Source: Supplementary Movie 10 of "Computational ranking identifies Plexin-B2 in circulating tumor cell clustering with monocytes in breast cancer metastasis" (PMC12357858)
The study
The authors examine the transmembrane protein Plexin-B2 (gene PLXNB2, or PB2) in breast cancer. They remove, reduce or re-express it in tumour cells and test how the cells behave in culture and in mice.

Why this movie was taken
It is one of a set comparing control MDA-MB-231 cells (a human triple-negative breast cancer line), PB2 knockout cells, and knockout cells given back full-length or mutant PB2. This one shows the knockout cells (CRISPR/Cas9, sorted as a pool; which of the two pools is not stated). In this assay, cells are trypsinised, dispersed to single cells, plated at 20,000 per well in 96-well plates coated with PolyHema, and imaged in an IncuCyte live-cell imager. Tumour cells appear green, presumably from an eGFP reporter; the green does not report Plexin-B2. Single panel, field 1.70 x 1.27 mm, scale bar 300 µm. There are 10 frames; no clock is printed and the interval is not given. Assays of this type were monitored for up to 24 h.

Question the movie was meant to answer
How are cells without Plexin-B2 distributed in the well, and does their arrangement change over time?

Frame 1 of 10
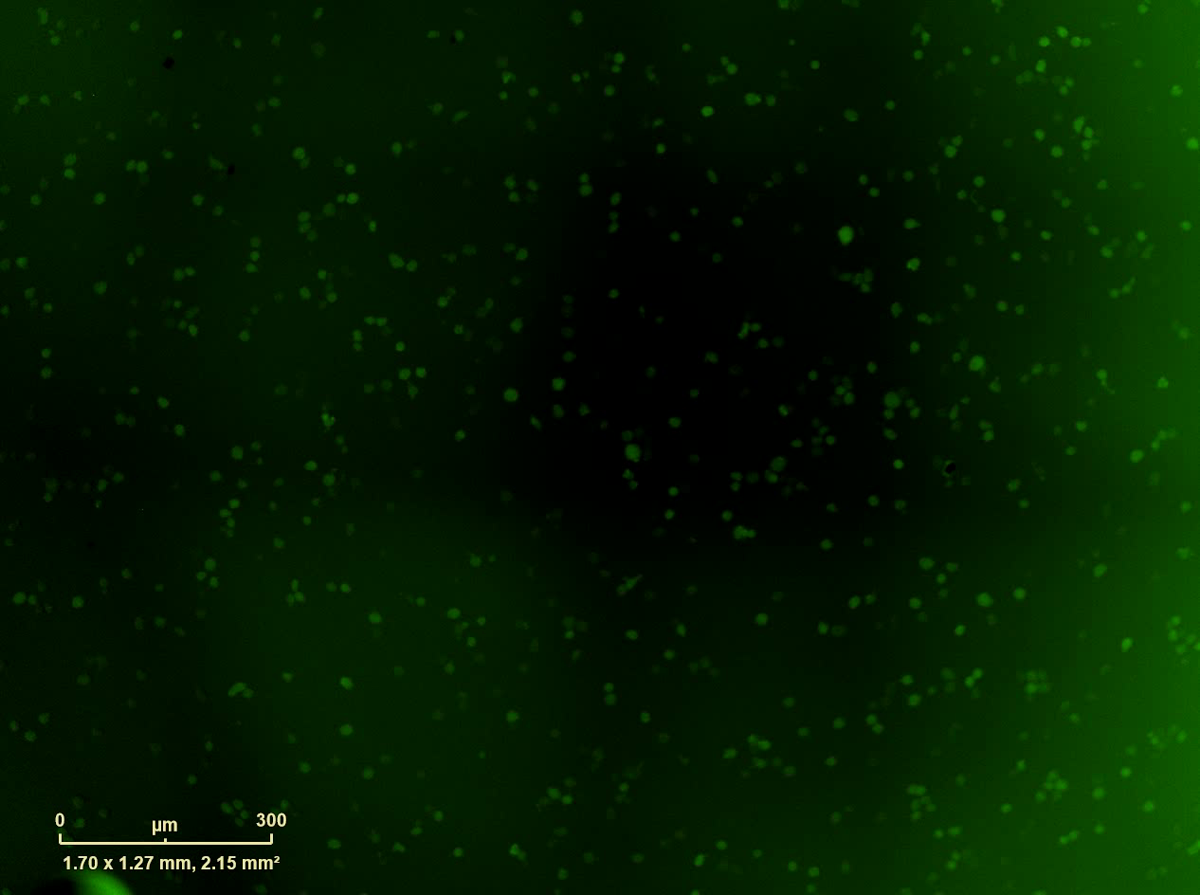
These are MDA-MB-231 breast cancer cells lacking Plexin-B2, just deprived of a surface to grip. PolyHema blocks matrix adsorption and integrin anchorage, so the cells cannot spread or crawl on the plastic as usual. Any lasting assembly must come from cells meeting, by settling, drifting or membrane activity, and then holding on through surface proteins and cortical actomyosin. MDA-MB-231 cells are known to have little E-cadherin, so other adhesion molecules must do much of this work; in other studies, such clustering bears on survival without anchorage and on metastasis by groups of circulating tumour cells. Plexin-B2 is known as a semaphorin receptor that signals to Rap and Rho GTPases, affecting adhesion and cortical tension. The experiment asks whether cells without it can still gather.

At this point the population is dispersed: several hundred rounded cells, roughly 15 µm across, lie scattered as singles, with some pairs and small loose groups but no large aggregate. The rounding fits trypsinised, unanchored cells. The small groups could be incomplete dissociation, chance neighbours or early adhesion, which one frame cannot separate. Fainter cells may carry less reporter or sit out of focus; neither speaks to Plexin-B2, and the uneven background rules out comparing brightness across the well.

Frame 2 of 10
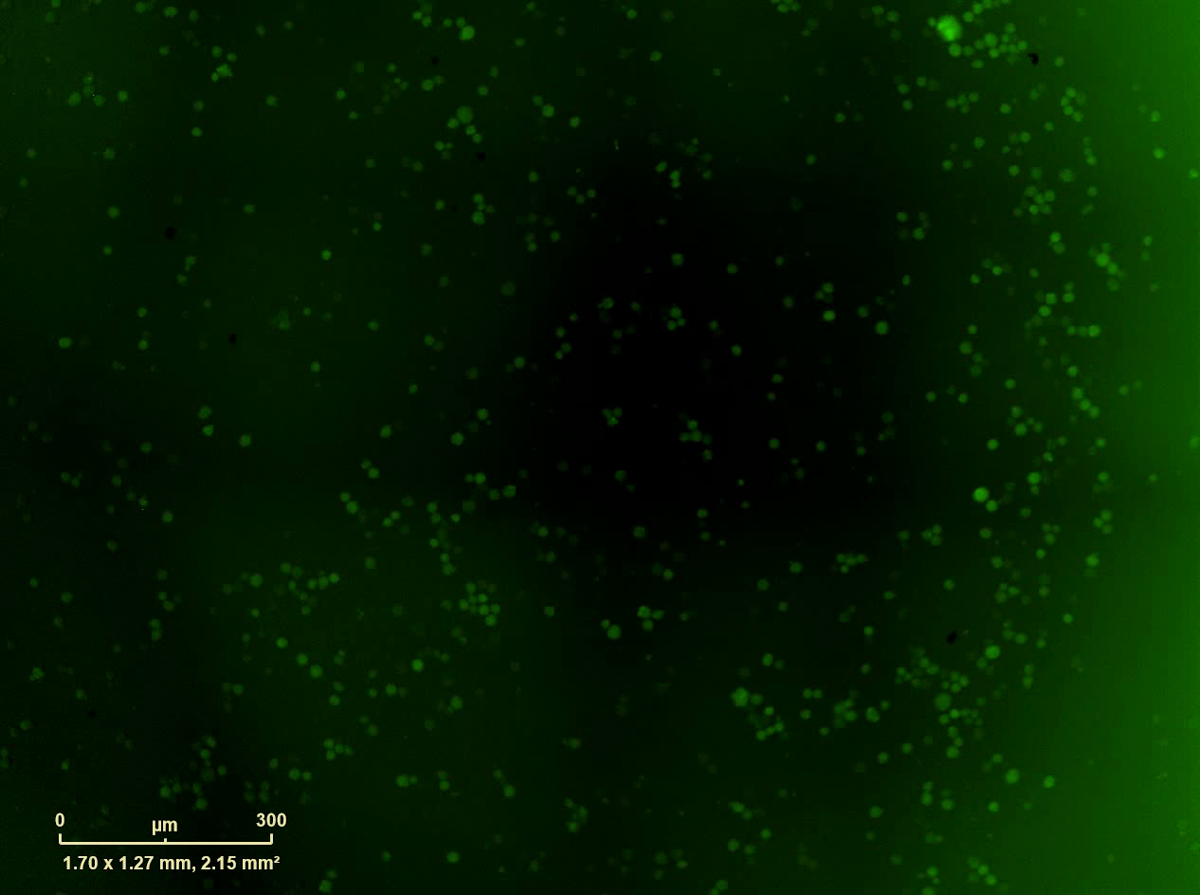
The knockout cells have been carried into a patchier arrangement, but they have not yet fused into compact aggregates. Loose groups of roughly three to ten cells are now more common, and a crowded band runs down one side of the well while other areas have thinned. Within the groups the cells remain round and separately outlined, sometimes in short chains. This suggests they are touching or lying close, without the strong adhesion and actomyosin contraction that would flatten contacts and pull a group into a smooth mass.

Cells that cannot grip PolyHema are probably swept together by settling and fluid flow, since crawling is unlikely. Dark specks shift together by about 240 µm against a fixed background, so the field itself seems to have moved, and some of the apparent redistribution is not cell movement. The cells look rounder and crisper than before, which fits settling or better focus. Without the control cells, none of this can be attributed to Plexin-B2 loss.

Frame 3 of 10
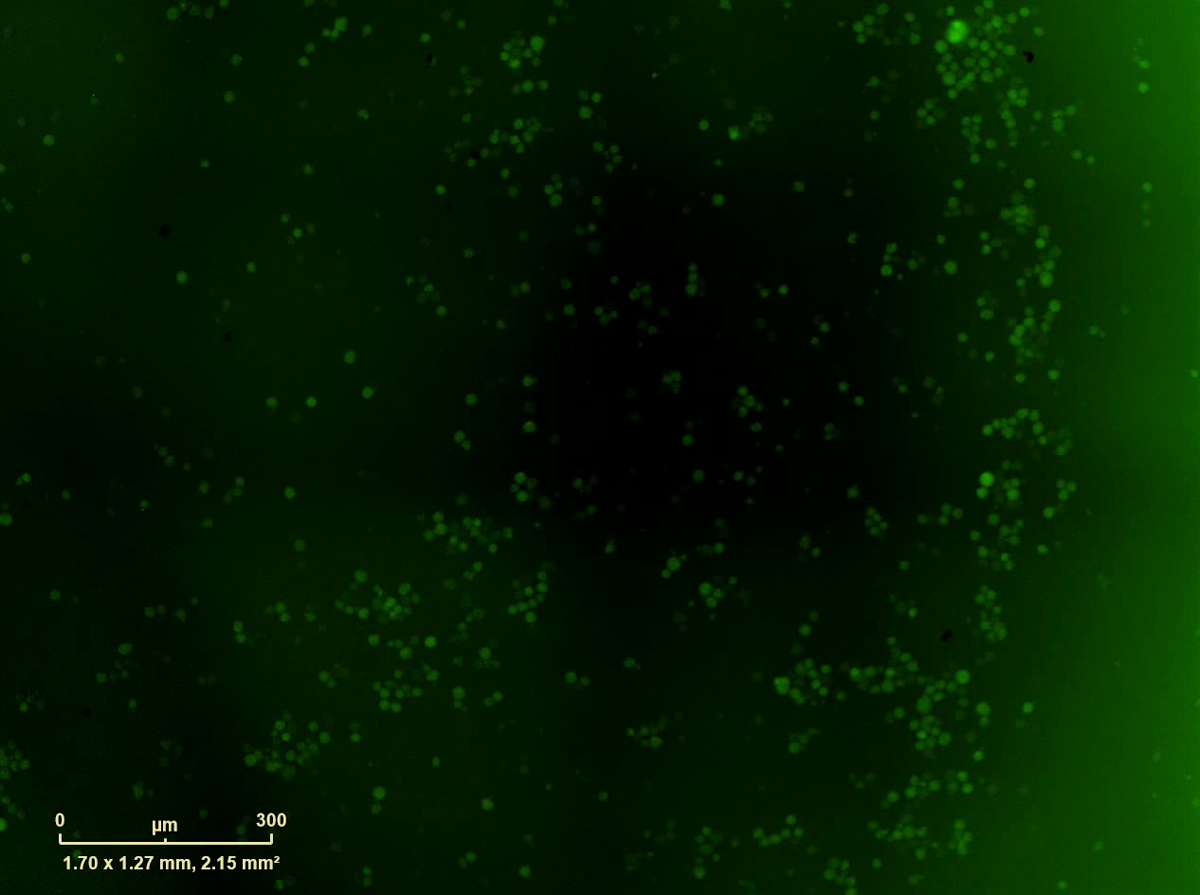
The knockout cells are gathering into larger groups, mainly by being carried together. The dark specks barely move this time (about 8 µm), so the redistribution is real. In the middle of the well, several groups with recognisable shapes seem to travel together, roughly 100 µm toward the crowded band, while bright cells within the band move only about 20 µm. Cells arriving where movement slows would pile up, and the band has narrowed and broken into clumps, the largest with some 30 or more cells. Such shared drift fits fluid flow or sliding over the non-adhesive coating better than individual crawling.

Small groups that survive the trip hint at weak adhesion, though neighbours in the same flow would also stay together. Even in the largest clump the cells remain round, with gaps between them, so contacts are not visibly flattening or compacting. Losing Plexin-B2 therefore does not prevent gathering; whether it limits the next step, tightening into a cohesive cluster, needs later frames and the controls.

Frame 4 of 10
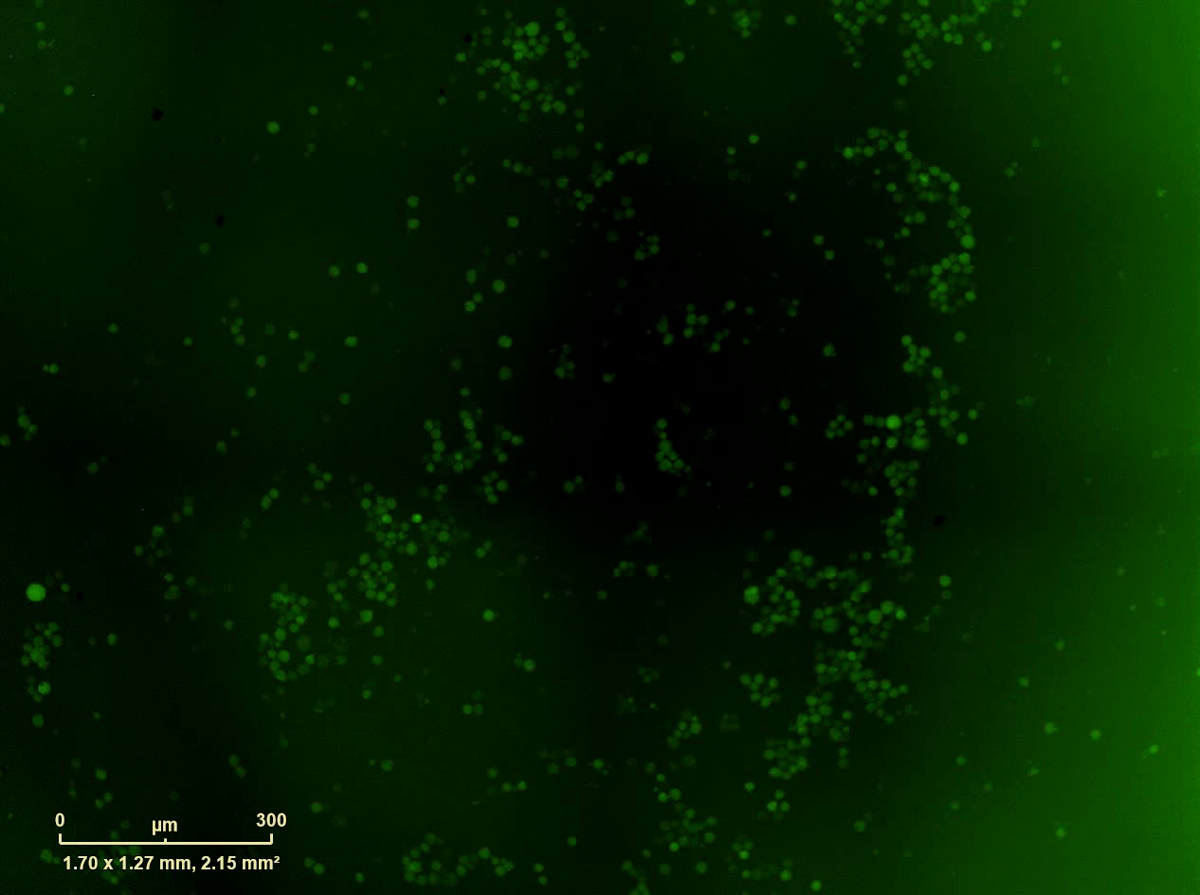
The knockout cells keep gathering, and the crowded band itself is now moving. The dark specks show that the field shifted by about 160 µm. After allowing for this, a bright cell in the band, probably the same one as before, has moved roughly 150 µm, mostly toward the middle, while a clump on the opposite half of the well has barely moved. The band is therefore not the fixed collecting place I suggested last time. Uneven drift, probably from fluid flow or sliding on PolyHema, brings neighbouring groups together and leaves thinner areas between them.

The lower part of the band has joined into a branching assembly of many tens of cells. At least one small group, with a bright cell at its edge, stays recognisable as it travels, which fits weak adhesion without proving it. Most cells are still round and separately outlined around open gaps, so without Plexin-B2 they collect into loose networks, with no visible compaction yet. Only the controls can show whether that is abnormal.

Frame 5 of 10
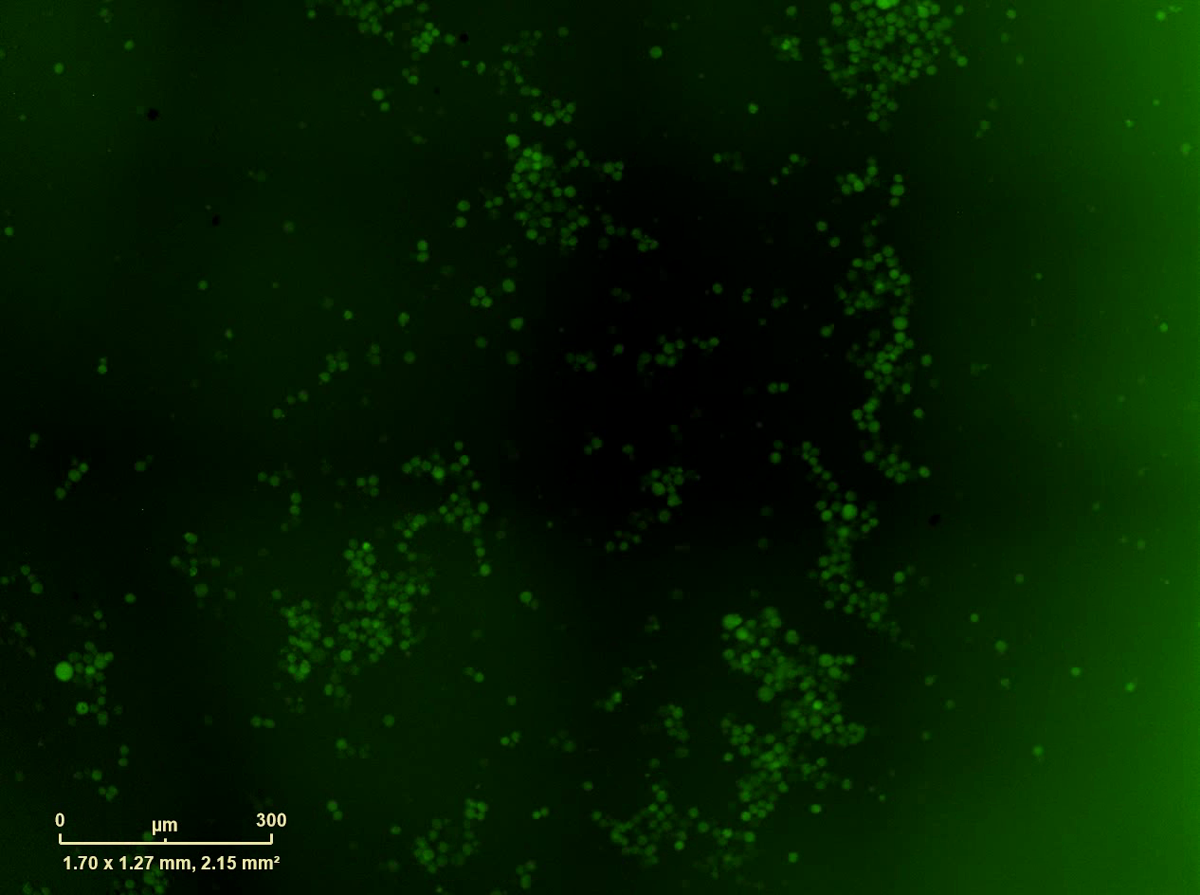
The knockout cells are now packing more tightly as moving groups run into slower ones. The dark specks shift only about 8 µm, so nearly all of this is real cell movement. Bright cells in the upper band and near the opposite edge travel roughly 120-150 µm in broadly the same downward direction, while the bright cell at the rim of the lower assembly moves only about 40 µm. Shared travel over such distances still fits carriage by fluid or sliding on PolyHema better than crawling.

Where travel slows, the branching assembly has drawn into a denser mass with fewer open gaps, and two loose clumps on the opposite half of the well have nearly merged. Cells clearly can approach and stay together without Plexin-B2, probably with some weak adhesion, although crowding alone could close these gaps. Individual cells remain round and cluster edges ragged, so flow-driven packing explains the change without requiring actomyosin compaction. A larger aggregate at the upper edge partly drifted into view, so its growth cannot be judged.

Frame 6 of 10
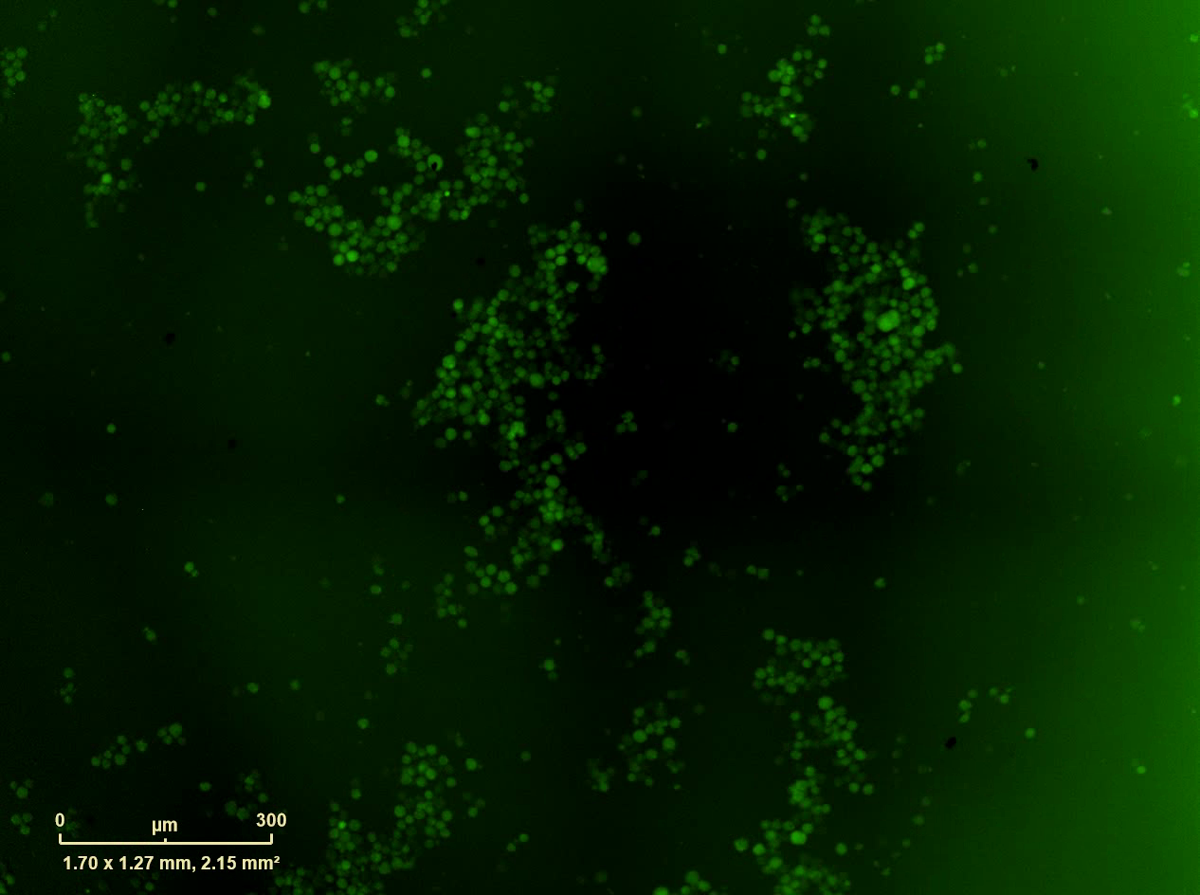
The knockout cells continue to collect into larger, still loose assemblies, although much of the new pattern comes from a different part of the well entering view: the dark specks show the field shifted by about 320 µm. Even after allowing for this, the central group, previously several dozen cells with scattered neighbours, now lies within an irregular assembly of well over a hundred, probably through arrival and merging of nearby groups. The aggregate formerly cut off at the upper edge is now fully visible, about 220 by 370 µm; if its bright cell is the same one, it has also drifted roughly 140 µm downward.

Cells lacking Plexin-B2 can therefore gather extensively, with drift probably bringing them together and weak adhesion perhaps retaining them. Most remain round and distinguishable, with open bays and ragged borders, so these assemblies show crowding without visible compaction. Some dense spots could be overlapping cells, and the upper groups newly in view say nothing about growth.

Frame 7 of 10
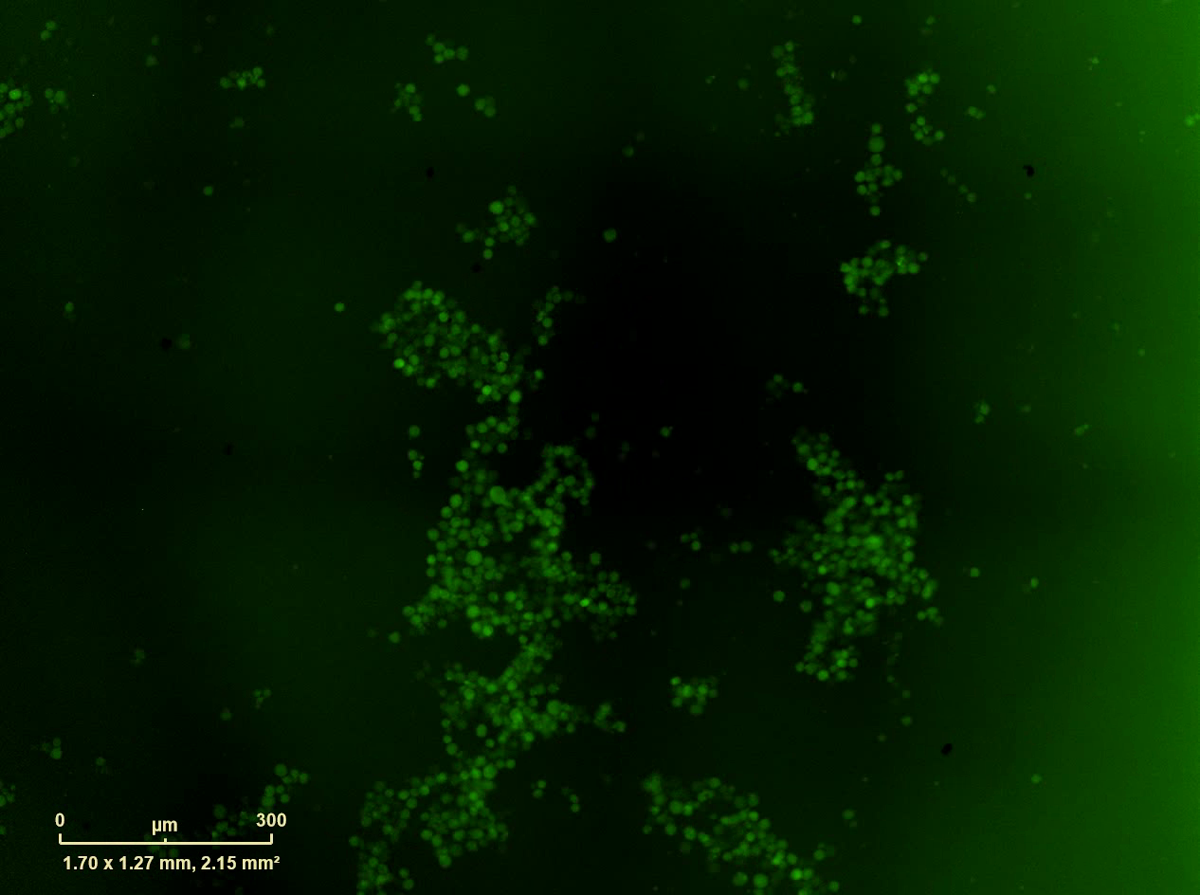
The knockout cells now travel as whole assemblies, and neighbouring ones are linking up. The dark specks shift only about 10 µm, yet the large aggregate, with its bright cell, and the central group both move roughly 300 µm toward the same side of the well. Such similar travel by two separate groups again favours carriage by fluid or sliding over PolyHema.

Both groups keep recognisable features, including the aggregate's arms and tail and a loop of cells at the central group's leading-away edge. This strengthens the case for weak cell-cell adhesion without Plexin-B2, although neighbours in a smooth flow would also stay together. The central group has probably gained cells from neighbouring groups, forming an almost continuous, branching chain over 800 µm long.

Some groups also draw in a little. The open, arc-shaped group behind the central one is probably the same as the denser lobe now joined to it; if so, its footprint has shrunk from about 44,000 to 29,000 µm², although some cells may have left it for the chain. The aggregate changes less, shortening from about 390 to 355 µm, with its footprint down by less than a tenth. Weak cohesion or pushing by the flow could do this. Borders stay ragged and most cells round, so there is still no clear contractile rounding into a compact sphere.

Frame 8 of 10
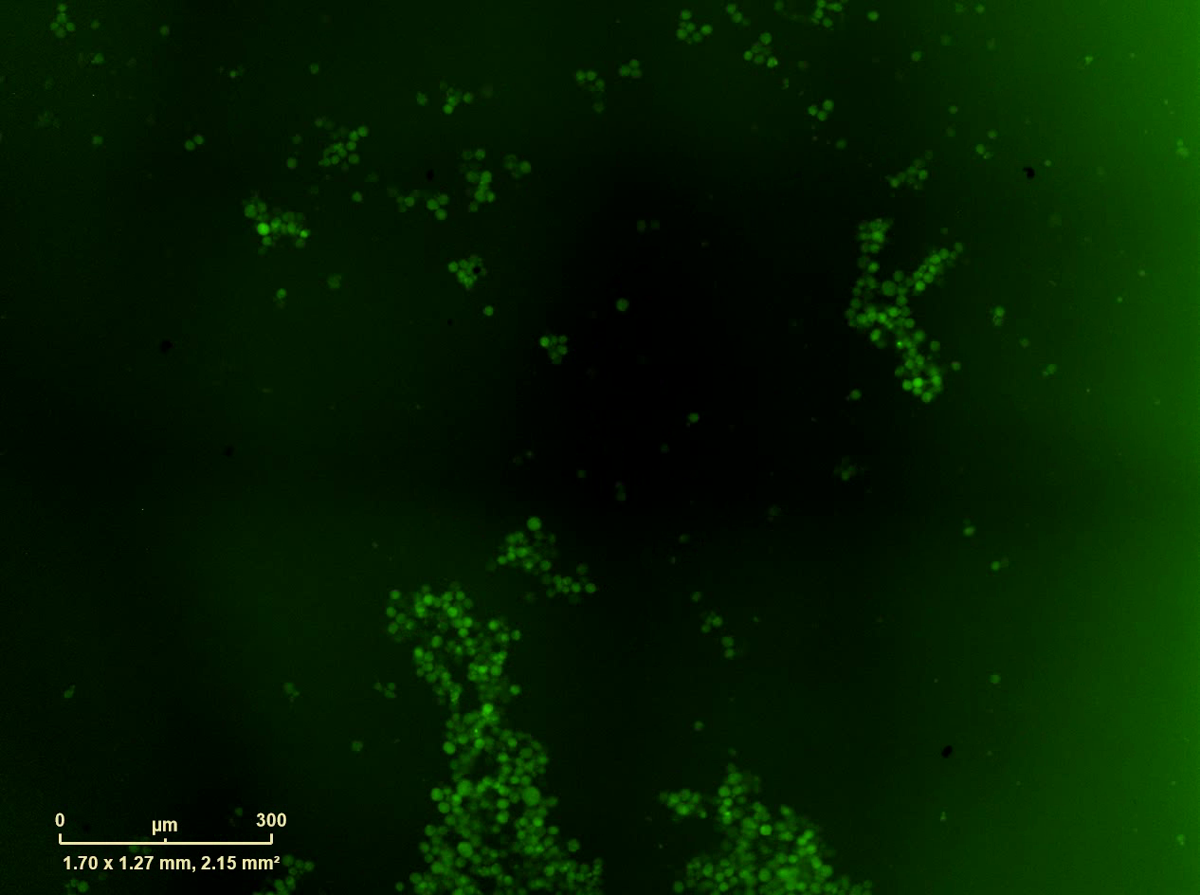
The knockout assemblies are still being carried and reshaped. The dark specks shift less than about 5 µm, so the movement is real, and it covers more ground than in the previous interval, although uneven frame spacing could account for that: the central group and the small cluster trailing it seem to travel roughly 400-470 µm in the same direction as before. The large aggregate probably moves a similar distance into the crowd at the edge of view. Much of both assemblies has left view, so their growth cannot be judged.

On the opposite half, a branched, K-shaped assembly of several dozen cells now stands near where three smaller groups had lain one behind another. They have probably joined while drifting less far, about 100-200 µm, consistent with uneven flow bringing groups together.

The central group keeps a recognisable lobe at its trailing end, with a gap inside as before, but the lobe's outline has changed and the earlier loop is no longer obvious. Cells may therefore be weakly held and able to shift past one another. Without Plexin-B2 they still join, yet remain round and ragged-edged, and nothing in view has rounded into a sphere.

